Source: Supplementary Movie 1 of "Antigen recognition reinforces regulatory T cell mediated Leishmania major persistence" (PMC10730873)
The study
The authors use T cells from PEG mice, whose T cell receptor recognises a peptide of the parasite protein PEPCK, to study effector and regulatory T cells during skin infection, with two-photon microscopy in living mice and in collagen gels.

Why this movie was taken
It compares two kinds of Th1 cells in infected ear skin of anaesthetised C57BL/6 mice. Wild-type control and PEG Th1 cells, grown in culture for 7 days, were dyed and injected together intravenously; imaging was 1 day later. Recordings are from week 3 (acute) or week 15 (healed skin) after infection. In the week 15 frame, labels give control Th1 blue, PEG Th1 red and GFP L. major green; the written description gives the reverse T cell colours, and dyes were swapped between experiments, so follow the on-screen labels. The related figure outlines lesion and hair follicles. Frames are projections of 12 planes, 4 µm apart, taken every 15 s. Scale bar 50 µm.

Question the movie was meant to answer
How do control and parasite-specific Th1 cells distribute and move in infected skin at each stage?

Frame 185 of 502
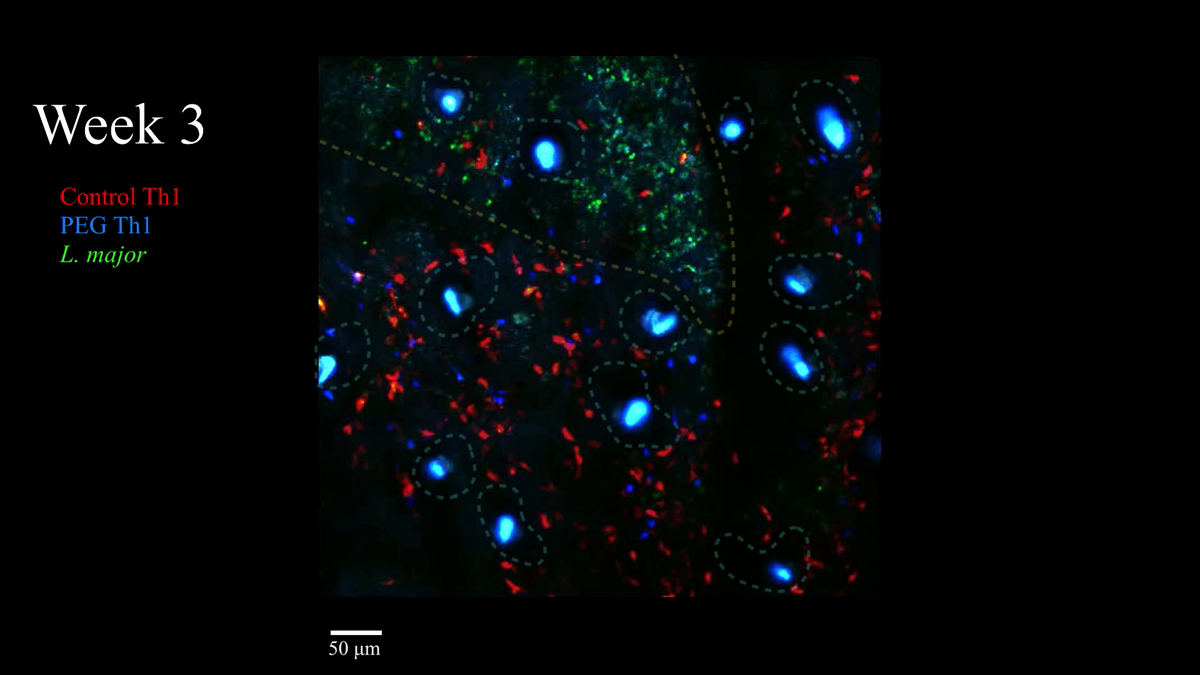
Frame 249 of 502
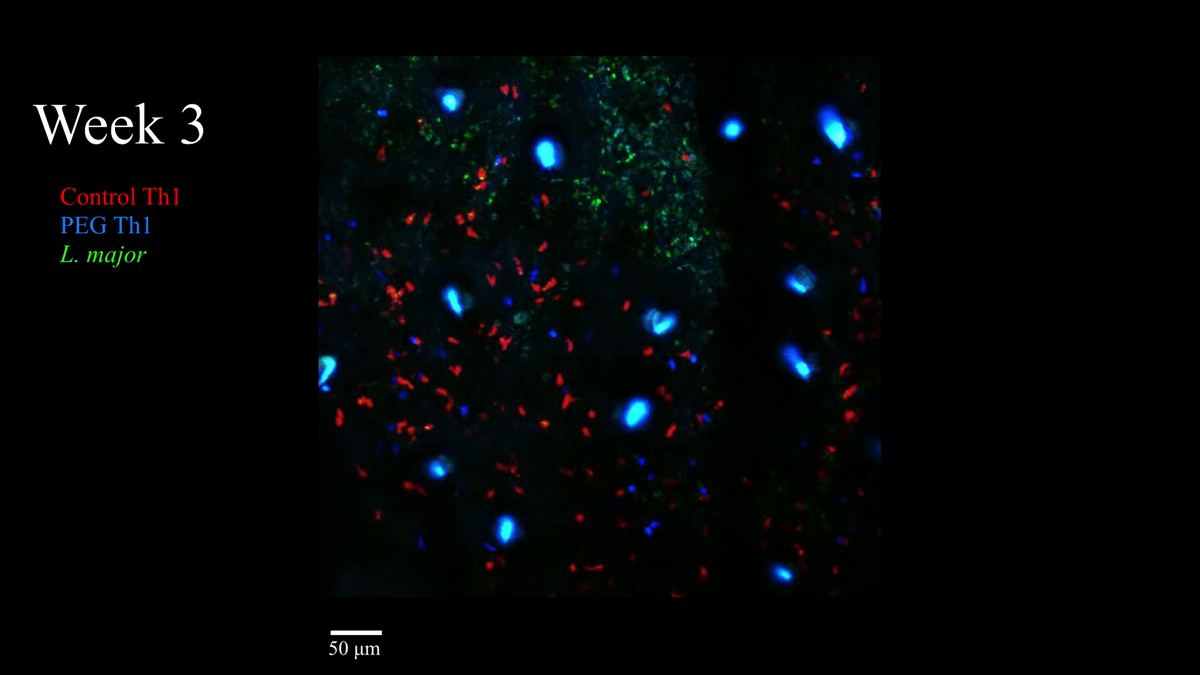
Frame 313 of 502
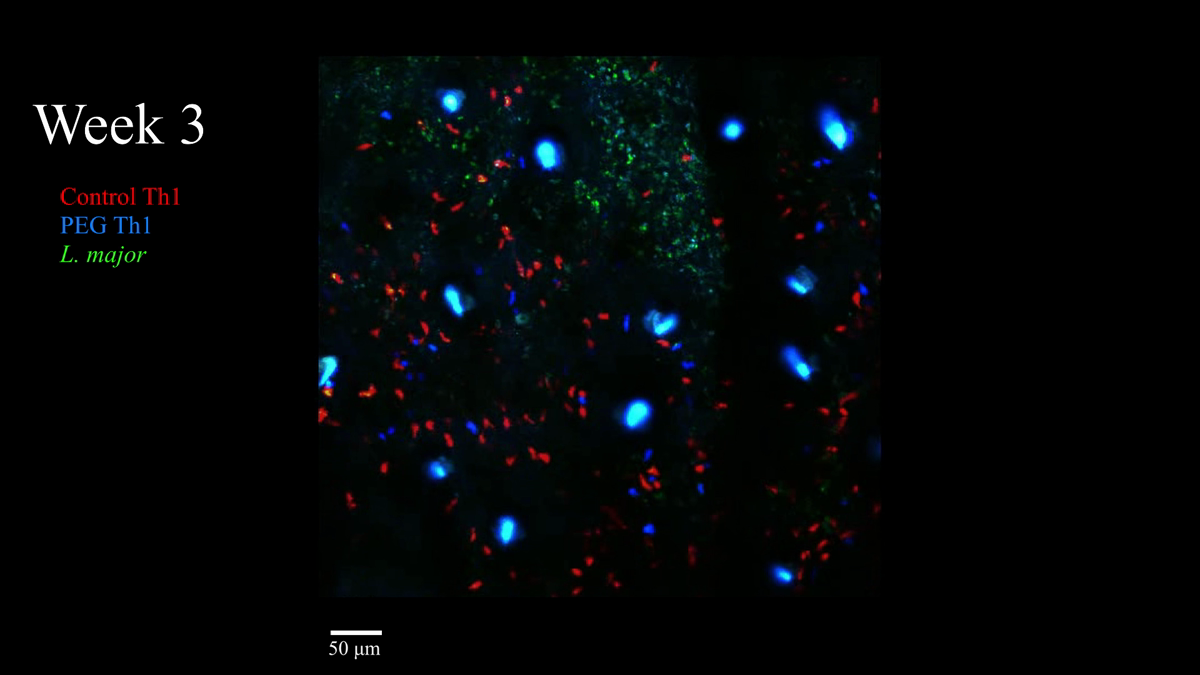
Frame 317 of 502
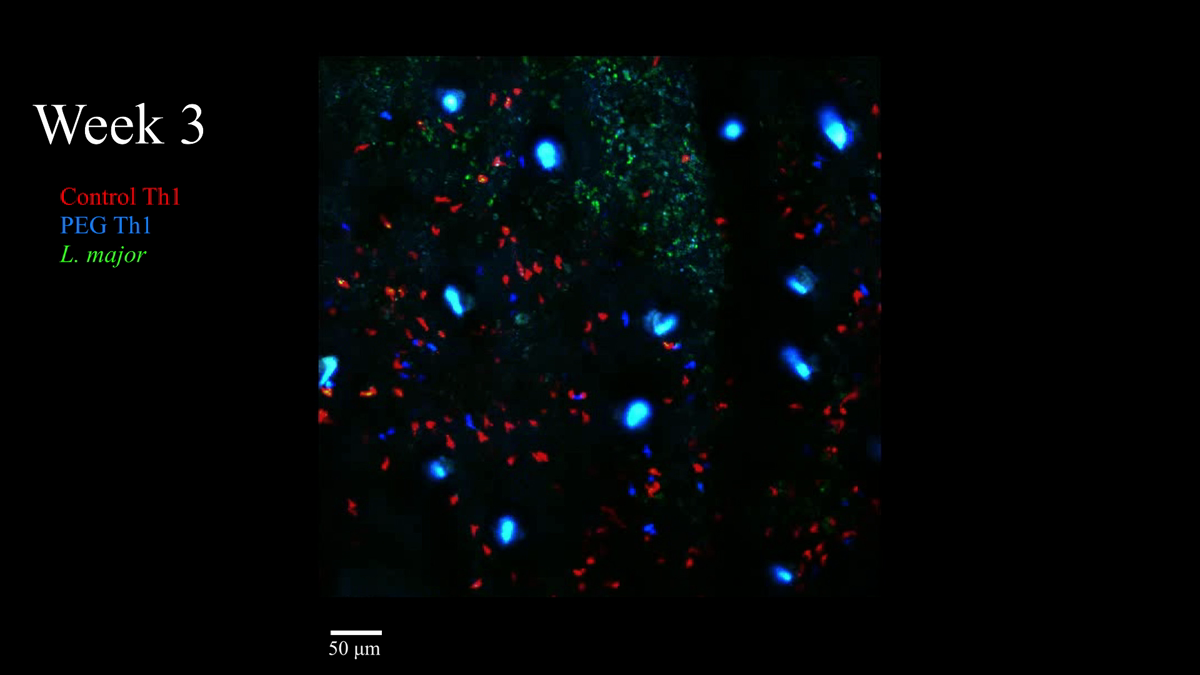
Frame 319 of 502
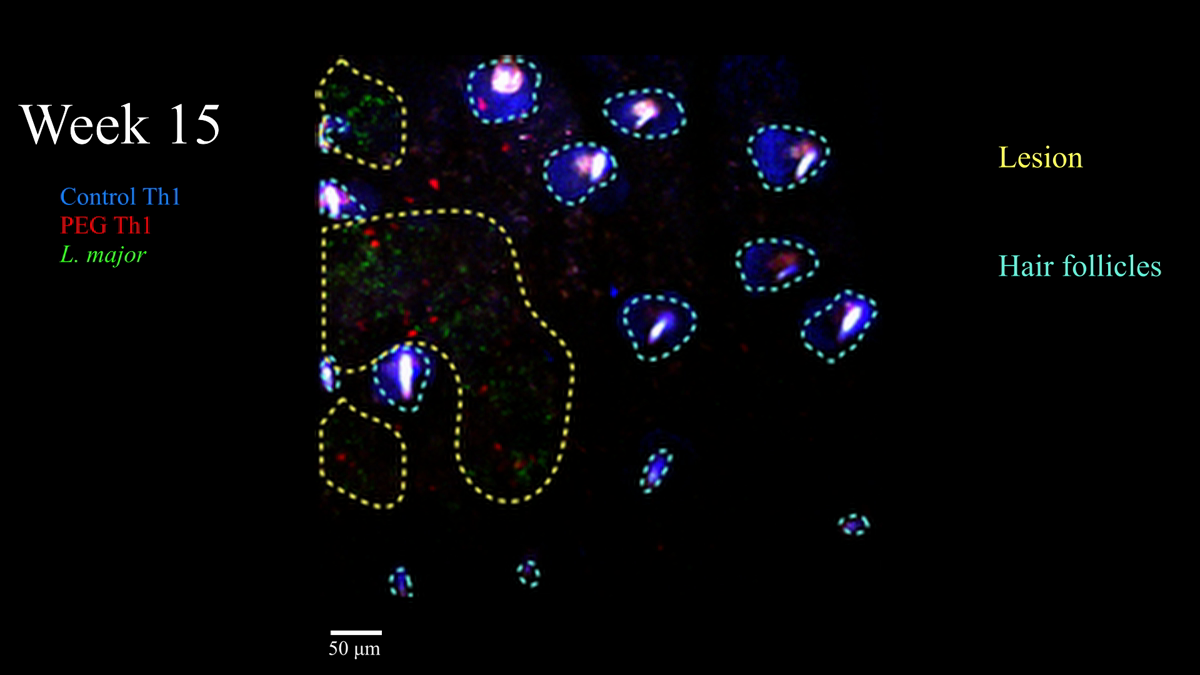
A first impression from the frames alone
Local PEG cell retention around a small outlying parasite patch, while control cells pass. Notes from close viewing record four or five PEG cells shifting only about 3-4 µm in three minutes, against about 13 µm for control cells in the same tissue. Inference: antigen may be better accessible or presented at small satellite foci than in the dense lesion, so useful Th1 contact may begin at outliers. Both populations share the matrix, which argues against a purely physical trap.

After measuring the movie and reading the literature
Parasite-specific T cells linger beside one small parasite patch
In one field of infected mouse skin, about five parasite-recognising T cells stay nearly still beside a faint parasite patch while most tracked control cells pass, but such cells stop just as firmly elsewhere, and slow ones elsewhere are no closer to visible parasites, so the patch is not shown to be the cause.

T cells that recognise a parasite antigen are expected to slow where it is shown to them. The first reader saw parasite-specific (PEG) cells lingering beside a small, dim green patch outside the main lesion at week 3. No file here can test cause: that needs MHC class II blockade or a signalling reporter, and more patches. The one test that could be run went against a parasite-linked effect. Outside the lesion and this patch, 11 slow PEG tracks were no closer to visible parasites than 36 fast ones (36.2 versus 37.0 um, p=0.42); slow control cells were closer.

The behaviour itself is real. Two persistent green points mark the patch, roughly 150-175 um from the outlined lesion. About five PEG cells stay there; two shift only 1.0-1.4 um in three minutes over about 22 minutes, and a pair touches, rotates and remains. Drift is about one pixel and duplicate frames were removed. Within 50 um, 6 of 9 PEG tracks and 3 of 12 control tracks are slow; controls move a median 11 um in three minutes. Among tracks of at least five minutes it is 6 of 8 against 0 of 7 (p=0.007, post hoc), but with shorter tracks p=0.087 and with a 4 um cut-off p=0.20.

The place is not clearly special. Elsewhere 15 of 43 PEG tracks are just as slow, and at the strictest cut-off the patch has 2 of 8 against 11 of 43. Shuffling labels, a cluster this large anywhere has p=0.13, and a PEG share this high anywhere p=0.22. Slow bodies lie 16-41 um from the green points, so contact with a visible infected cell is not seen. A second faint patch had no PEG cells, and week 15 could not be tracked reliably.

I give local antigen about 45%, chance grouping 35%, a local niche or dye effect 15%, dead cells or bleed 5%. The larger idea, that outlying foci give better antigen access than the dense lesion, is untested: the densest zone held one PEG track and five control tracks, mostly slow in both.

The paper reports PEG slowing for the population but does not outline this patch in Fig. 2B, and Supplementary Fig. 2 has no distance analysis. A review that I opened describes earlier imaging in which only a subset of specific CD4 cells form stable contacts. What remains new is one patch in one field. Tracking against mapped parasite foci across many mice would decide it.

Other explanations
(1) Chance grouping of PEG cells that stop all over the field, whatever the reason: about 35%. For: no distance link outside lesion and patch (p=0.42), equally slow PEG tracks elsewhere 15/43, field-wide p=0.13, 0.22 and 0.95. Against: 6/8 versus 0/7 contrast with controls. (2) Antigen-independent local niche or PEG/CMAC-specific slowness: about 15%. For: a follicle lies just above; slow PEG cells also sit near other follicles; one dye arrangement at week 3. Against: most controls pass; the paper swapped dyes and still found PEG slower. (3) Dead or engulfed dyed cells, autofluorescence or bleed: about 5%. For: two cells hardly shift in 22 min; the brightest of the pair gains green. Against: outline changes, the pair joins and rotates. (4) Drift, duplicate frames or compression as the main cause: unlikely; drift about 1 px, moving cells beside still ones.

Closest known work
Nearest opened: PMC10730873 (source paper): the same PEG slowing and arrest at population level; differs in not resolving single patches. PMC8172142 (review, opened): describes earlier L. major skin imaging (its reference 126, Filipe-Santos 2009, not opened) in which specific and non-specific CD4 cells both enter, specific cells slow and accumulate, and only a subset form stable contacts, suggesting physical or immunological barriers; also IFN-gamma acting up to 80 um away (reference 128, Muller 2012, not opened). That already covers uneven antigen contact; the passage does not name satellites as preferred sites. PMC2837408 (passages opened): L. donovani liver granulomas, CD8 cells, infected macrophages without local T cells; other organ and cell type. PMC4866325 (abstract only): skin CD4 memory cells cluster with antigen presenting cells around follicles, relevant to rival 2. Left as new: only a description of one outlying patch with about 5 retained PEG cells.

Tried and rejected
PEG displacement against smoothed green: rho 0.21, p=0.10, wrong direction; against distance to GFP points: rho 0.28, p=0.027 for PEG but also 0.18, p=0.013 for controls. An apparent closeness of slow PEG cells to GFP (median 22 versus 36 um) included lesion cells and vanished outside the lesion; withdrawn. Site-level correlation with green contrast (rho 0.12) uses overlapping circles. First blue tracking mixed in GFP puncta and hair; colour-filtered in a check. Automatic outline distance picked up dashed hair-follicle pixels (75 um), so lesion distance is given from the approximate outline. Week 15 tracking judged unreliable. My first version called the lesion more than 200 um away and several arrests free of GFP within 30 um; corrected.

